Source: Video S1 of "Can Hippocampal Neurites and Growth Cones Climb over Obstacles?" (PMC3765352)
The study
The authors grow dissociated hippocampal neurons from newborn (P2-P3) Wistar rats on transparent silicone (PDMS) surfaces patterned with parallel raised lines 100, 300 or 600 nm high, and test how growth cones and neurites behave when a physical pattern is combined with a chemical guidance cue, Netrin-1.

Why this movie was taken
It is an example of the turning assay on the lowest lines (100 nm high, 2 µm wide, repeating every 4 µm), 24 h after plating. A glass micropipette, its tip placed about 100 µm from the growth cone centre, ejects repeated small pulses of Netrin-1 (300 ng/ml) to make a steady gradient for 1 h. Single panel, unlabelled live cells in transmitted light (the paper's stills of this assay are DIC), 60x oil objective, one image every 60 s. There is no printed clock or scale bar; whether any frames precede the Netrin-1 is not stated.

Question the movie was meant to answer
How do the growth cone, its filopodia and the neurite behind it behave over time, relative to the lines and to the pipette?

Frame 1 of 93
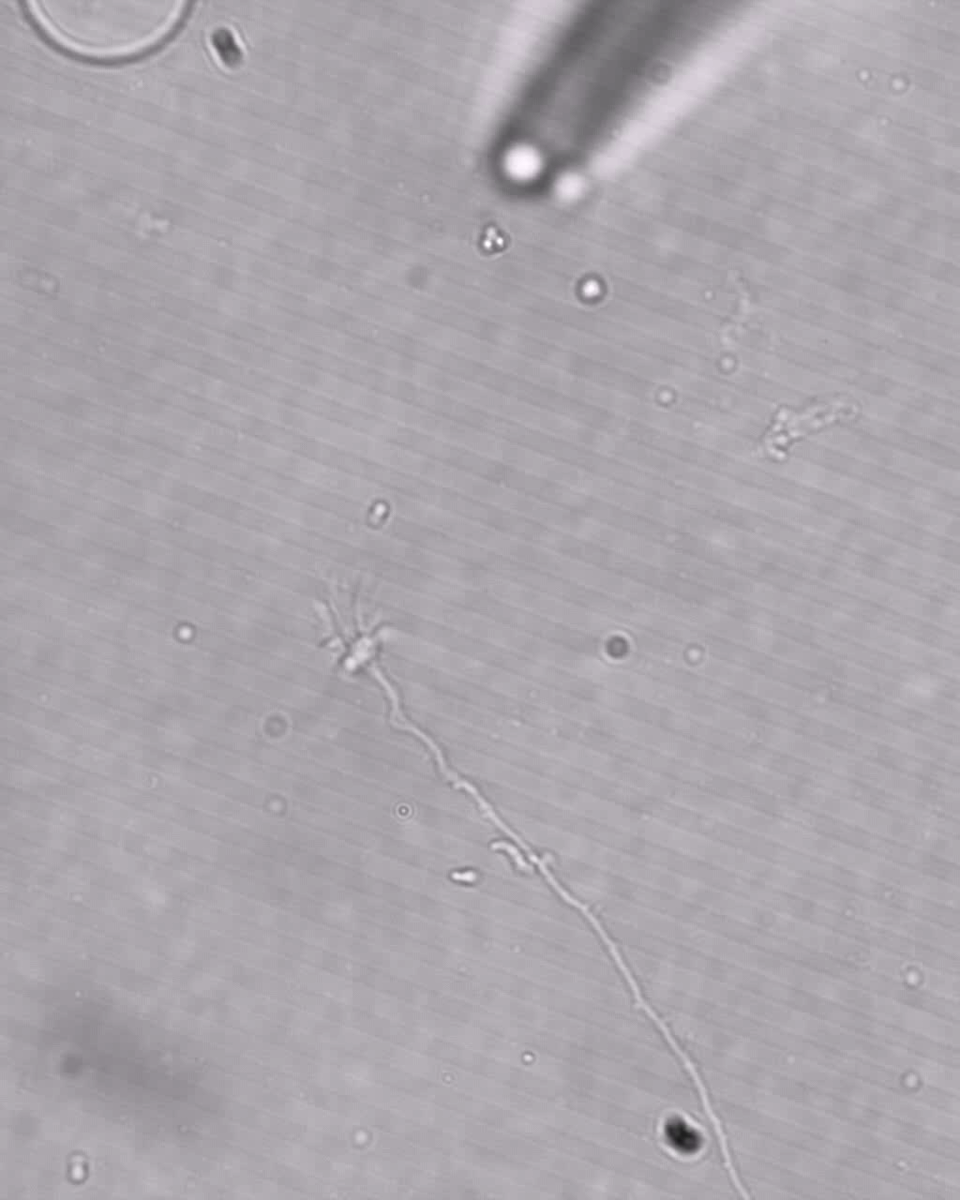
A single hippocampal neurite is advancing over ridged silicone, its cell body out of view and its growth cone facing open substrate. In growth cones generally, filopodia are bundles of actin that polymerise at their tips while myosin drags the actin rearward. Adhesions that couple this flow to the substrate turn it into traction, and microtubules then enter the favoured side and consolidate new shaft. Netrin-1 can bias this machinery: in other work, its receptor DCC acts through Rac1 and Cdc42 to promote protrusion (PMC4970703), although other receptors or low cAMP can turn attraction into repulsion.

The experiment sets two cues against each other: 100 nm ridges, which could steer filopodia along their length, and Netrin-1 from a pipette ahead of the cone and off to one side. Scaled by the 4 µm ridge repeat, its tip lies only about 45 µm away in the plane of view. Ridges this low are probably easy for micrometre-scale protrusions to climb.

Now, the growth cone is small and compact, with several slender filopodia fanned forward, most of them pointing across the ridges. The gently sinuous shaft also crosses many ridges, obliquely at about 30-35° to them, so this neurite had already grown over them. That forward bias cannot yet be credited to Netrin-1, since one frame shows no response and the start of ejection is unknown.

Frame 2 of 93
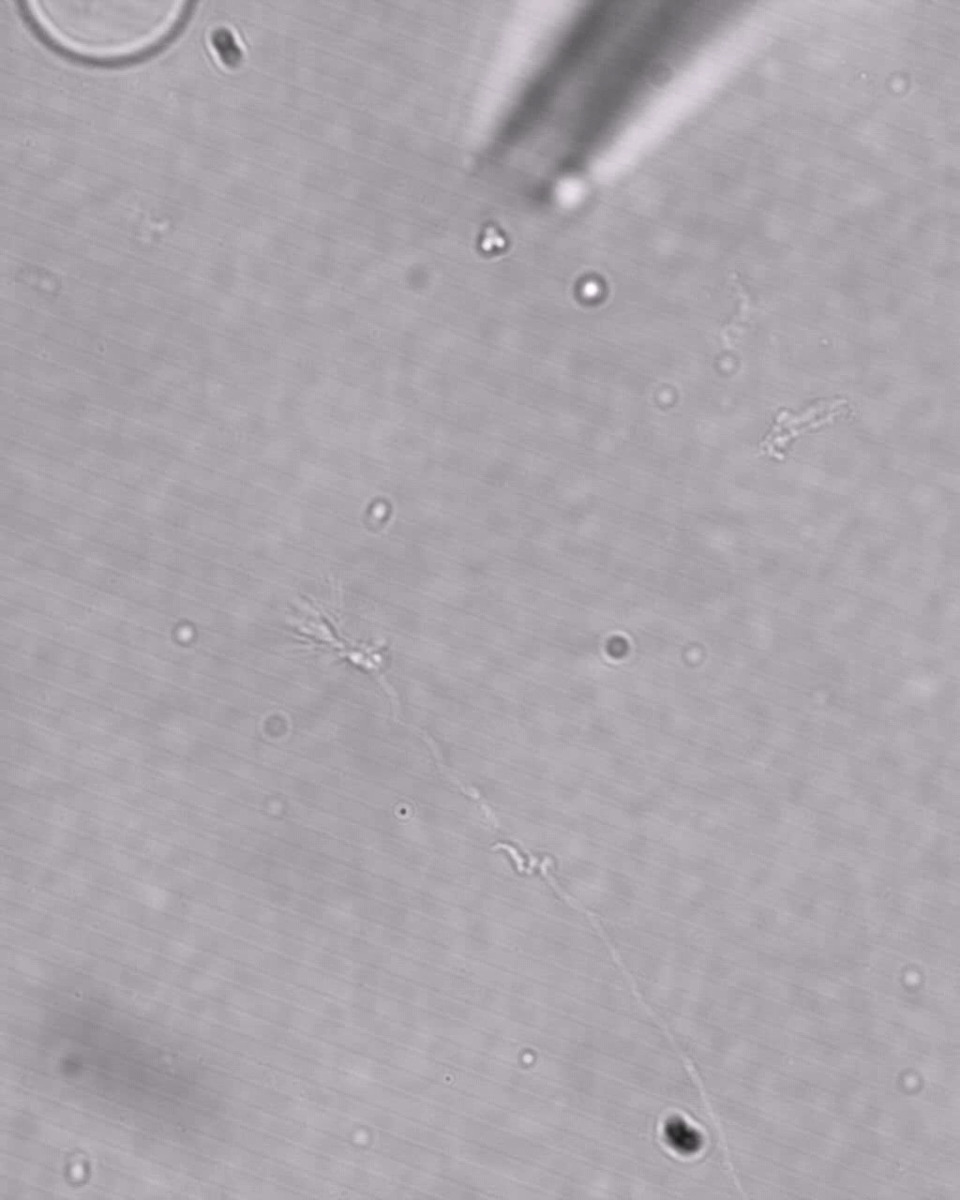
The growth cone is re-aiming its exploratory machinery without advancing. Its central body stays almost where it was, while the filopodia that fanned mainly forward now spread to the side facing away from the pipette, some nearly parallel to the ridges and others still crossing them. Filopodia can extend, pivot or retract within a minute, so this probably reflects actin turnover and lateral swinging. Consolidating a new direction would need adhesion and microtubule entry, and no new shaft has formed.

The swing is opposite to what attraction to Netrin-1 predicts, but one interval cannot separate repulsion or ridge guidance from random searching. The pipette tip also looks different, which does not tell us when ejection began.

The shaft keeps its path across the ridges, and its fainter outline is probably a focus change rather than thinning. The small irregular projection partway along it persists, perhaps a side protrusion or attached material.

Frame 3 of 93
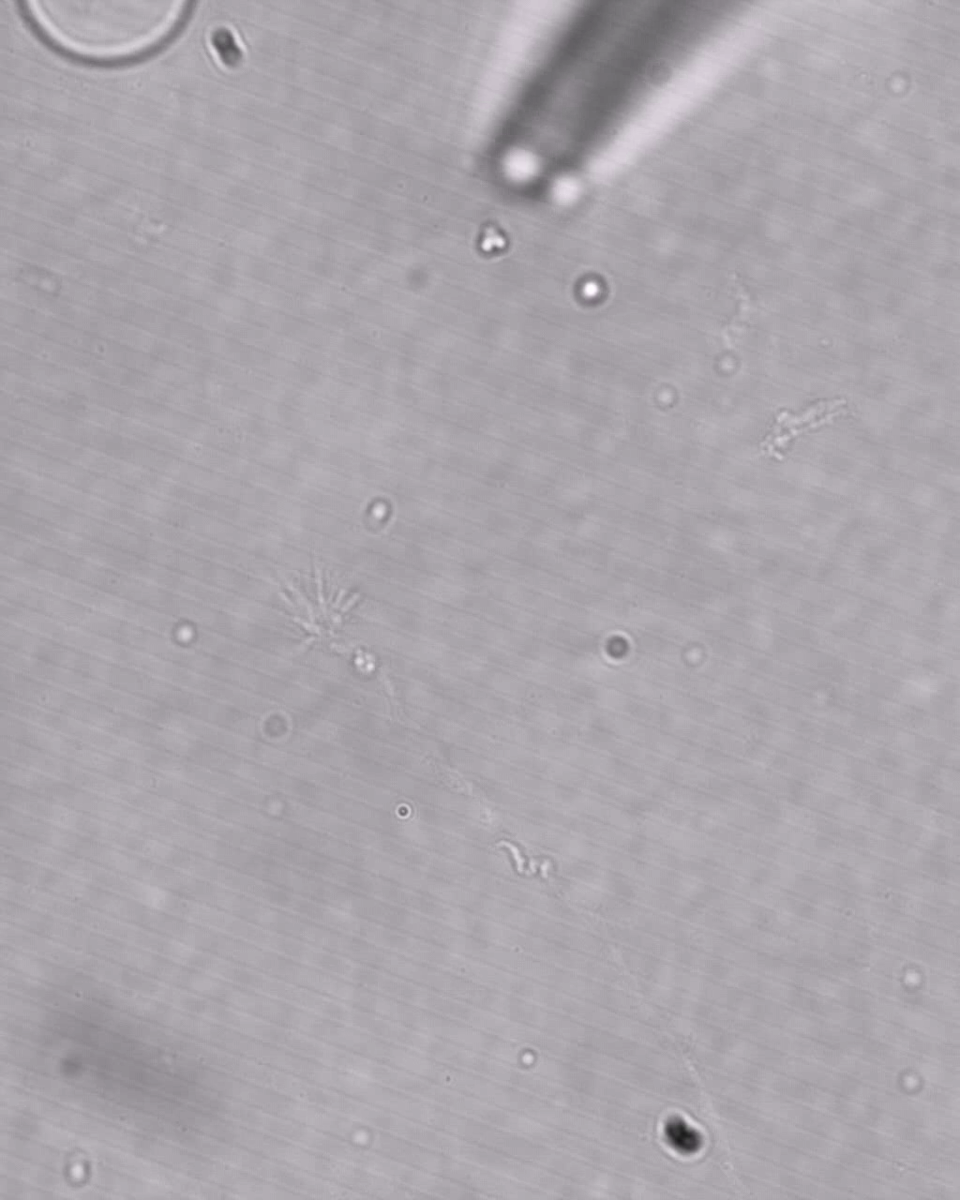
The growth cone has opened its one-sided spray of filopodia into a broad, nearly symmetrical fan, and the hub from which they radiate has shifted forward. A compact rounded body stays where the cone's centre was, joined to the fan by a short neck. Since the leading filopodial tips gain little ground, this looks more like the peripheral domain spreading onto substrate already explored than net elongation. Adhesion and actin assembly at the front probably support it, while organelles and microtubules lag in the rounded part, though nothing here labels them.

Filopodia now reach toward the pipette side as well as away from it, many crossing the ridges. The previous minute's swing away was therefore not sustained, which favours random searching over repulsion or ridge guidance. The new pipette-side filopodia could be an early Netrin-1 effect, but the even fan does not yet show a bias. The shaft has faded further, probably through focus, and its path is unchanged.

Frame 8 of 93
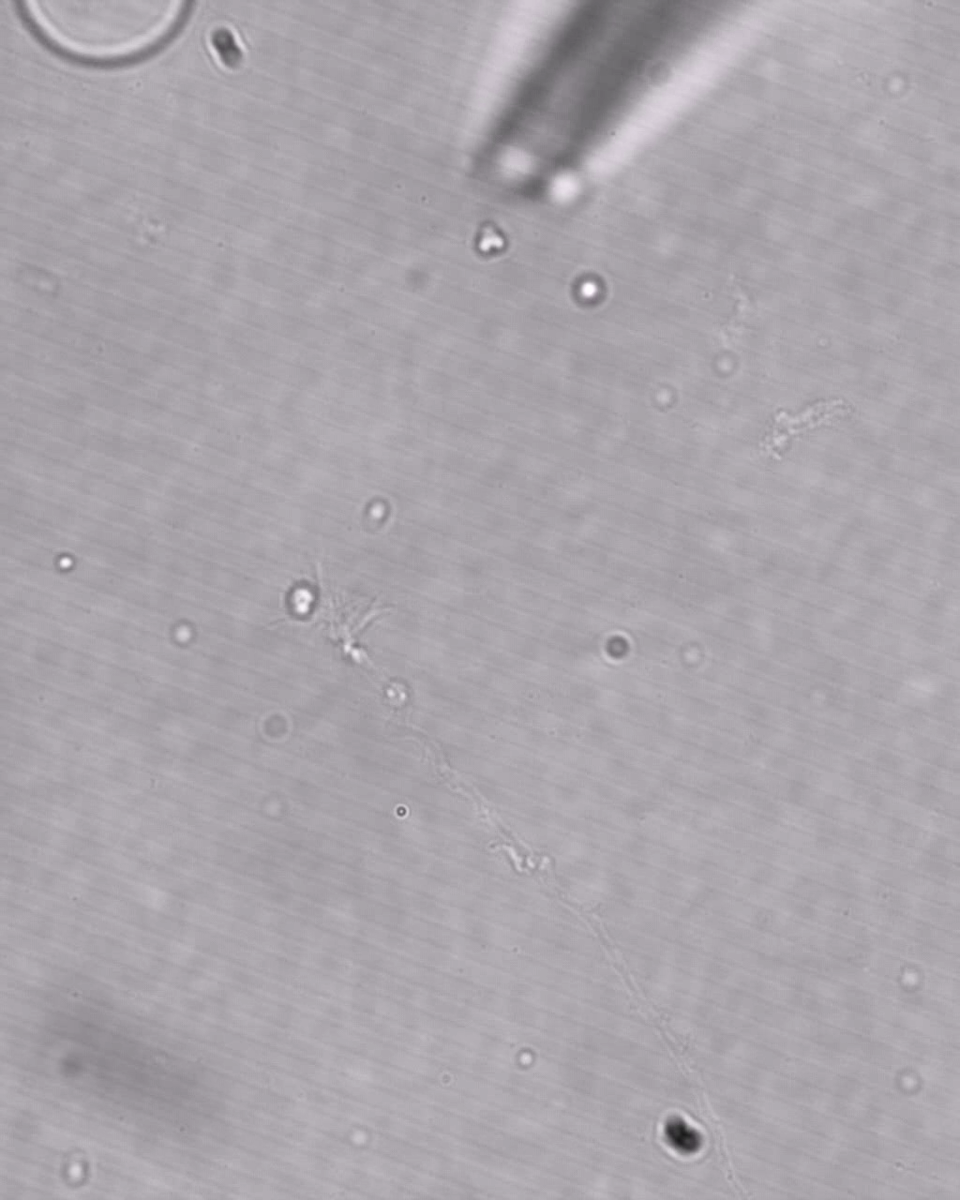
The growth cone cycles through protrusion and partial collapse, and after five minutes it has lost ground. It first narrowed its fan and pushed its hub slightly forward, then for one image swept its filopodia sideways to the pipette side. That fan lay close to the ridge direction and some 60-100° off the line to the pipette tip, so it fits passing ridge alignment or random searching better than attraction. Over the last two minutes the brightest part of the hub fell back about 5 µm along its own path, to a smaller cone with fewer filopodia, several of them angled toward the pipette side. Myosin tension probably outpaced adhesion at the front, whether as routine pausing or a repulsive response.

The rounded body is slipping rearward along the neurite, even while the hub was advancing. This weakens my earlier reading of it as a stationary, organelle-rich centre. A vesicular swelling or attached cargo carried backward fits better.

The older shaft keeps its path across the ridges, so the retraction is confined to the distal end. The new round object beside the cone is probably a settled floating particle, since another appeared nearby.

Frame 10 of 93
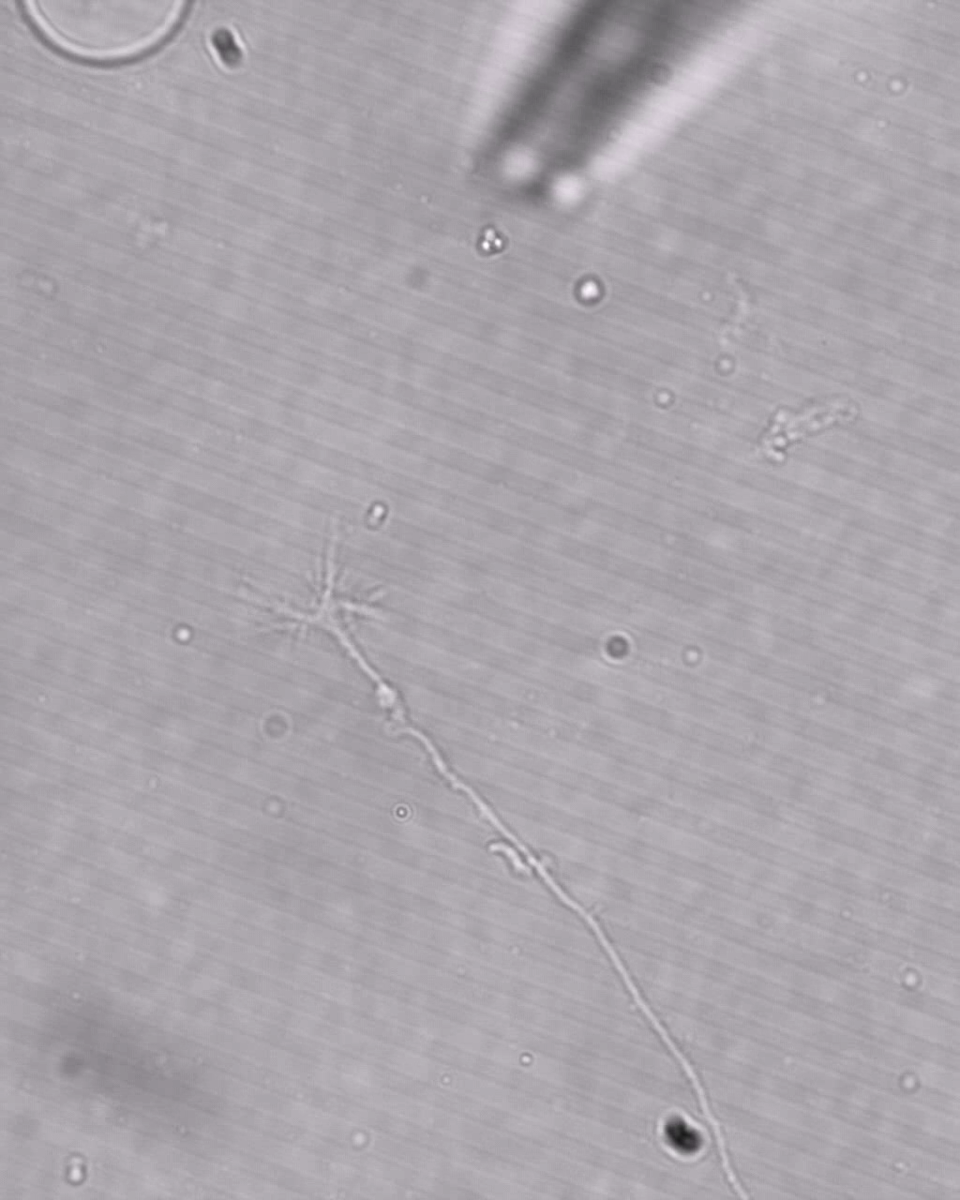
The growth cone has rebuilt its protrusive front. In the first minute its hub reappears farther forward on a clean neck, with filopodia mostly on the side away from the pipette. A minute later the hub has barely moved, but the filopodia form a star: one long filopodium extends across the ridges, angled from the neurite's axis toward the pipette side, while others reach sideways, some nearly parallel to the ridges. Fresh actin assembly with rapid filopodial turnover probably drives this. The spread on both sides still looks like searching rather than a committed turn.

Refocusing coincided with the apparent advance, so its size is uncertain, and my earlier "retraction" may partly have been poor focus.

The shaft is continuous and unthinned, still crossing the ridges. The rounded body now appears as a swelling of the neurite and has stopped slipping rearward, favouring a varicosity over attached cargo. The hooked side projection may be a short branch. The object beside the cone has gone, consistent with a loose particle.

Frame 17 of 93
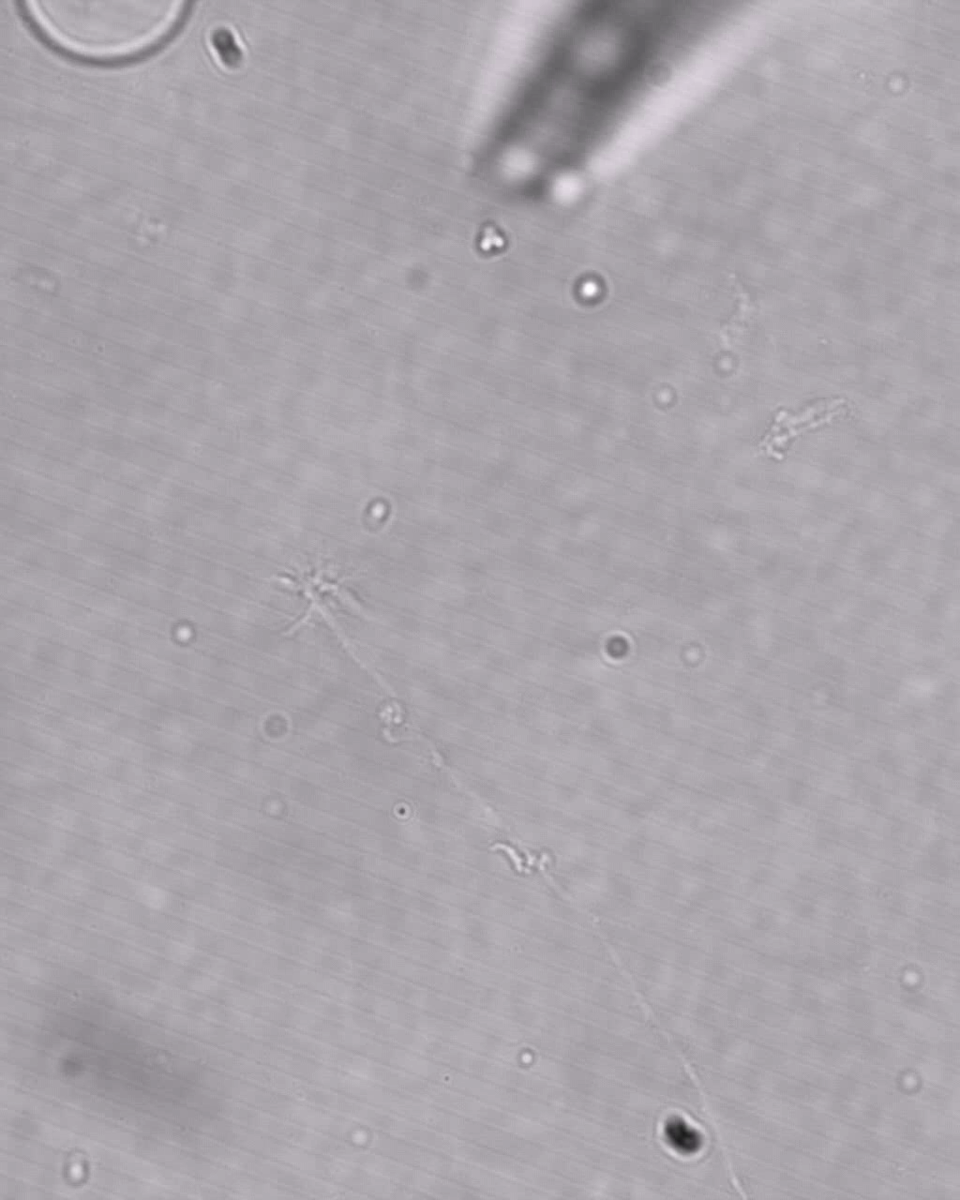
The growth cone keeps sampling in all directions and gains only a little ground. Its long filopodium first swings away from the pipette. A minute later, several long filopodia reach to the pipette side across the ridges, though well off the line to its tip, and they are lost by the next minute as the cone shrinks to a compact tip. The bias therefore seems not to have been stabilised, probably because actin-adhesion coupling failed before microtubules could enter.

The cone then puts out short, thick forward protrusions, perhaps bundled filopodia or small lamellipodia, which give way in the next new image to many short filopodia radiating from the hub. The hub ends only about 1-2 µm farther along the neurite's original heading, so there is still no turn toward Netrin-1, and ridges are still being crossed.

The swelling has drifted rearward again by about 2 µm, correcting my view that it had stopped; a slowly transported organelle packet is possible. It is nearing a small kink in the shaft that carries a short loop on its outer side. The shaft's route and side projection persist, and its late faintness follows a focus shift that also dims the ridges.

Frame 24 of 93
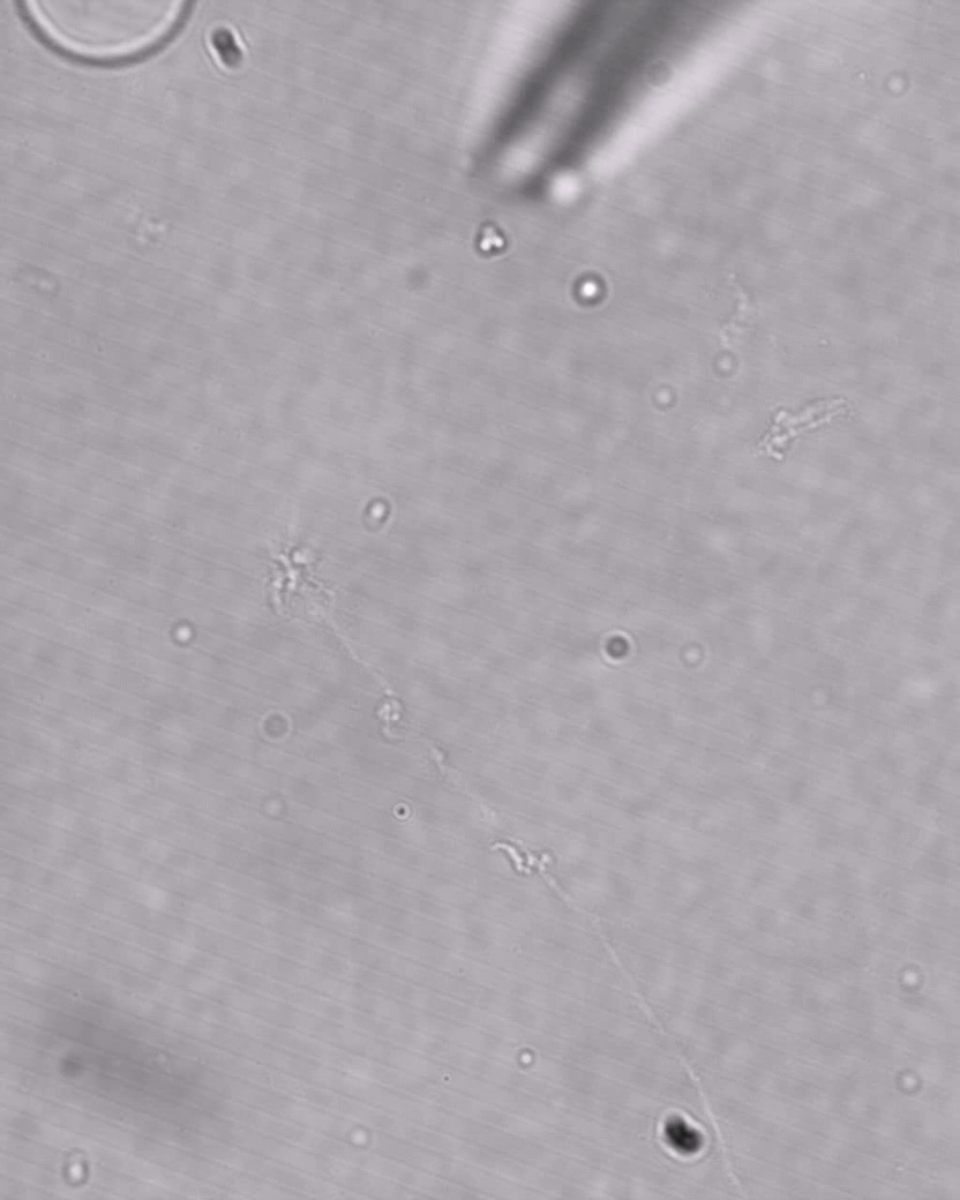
The growth cone makes a real but small step, then shortens its protrusions without giving the ground back. Each image is now shown three times, so only two new moments are seen and nothing shows the cone holding still. By the first of them its hub has shifted roughly 2 µm, scaled from the ridge repeat. The shift is forward and away from the pipette side, close to the ridge direction. Refocusing accompanies the step, but the new position remains once the ridges are sharper again, so focus alone cannot explain it.

At the new site, long filopodia reach ahead across the ridges and others extend sideways. The cone then becomes compact, with short knobby protrusions and one fine filopodium still pointing forward. Adhesions probably held the advanced hub while actin bundles shortened or folded back.

One sidestep away from Netrin-1 gives no sign of attraction, and cannot separate repulsion, ridge guidance or random wandering. The swelling stays nearly in place, so its rearward drift is intermittent. The shaft, briefly in clear focus, is continuous and keeps its route across the ridges.

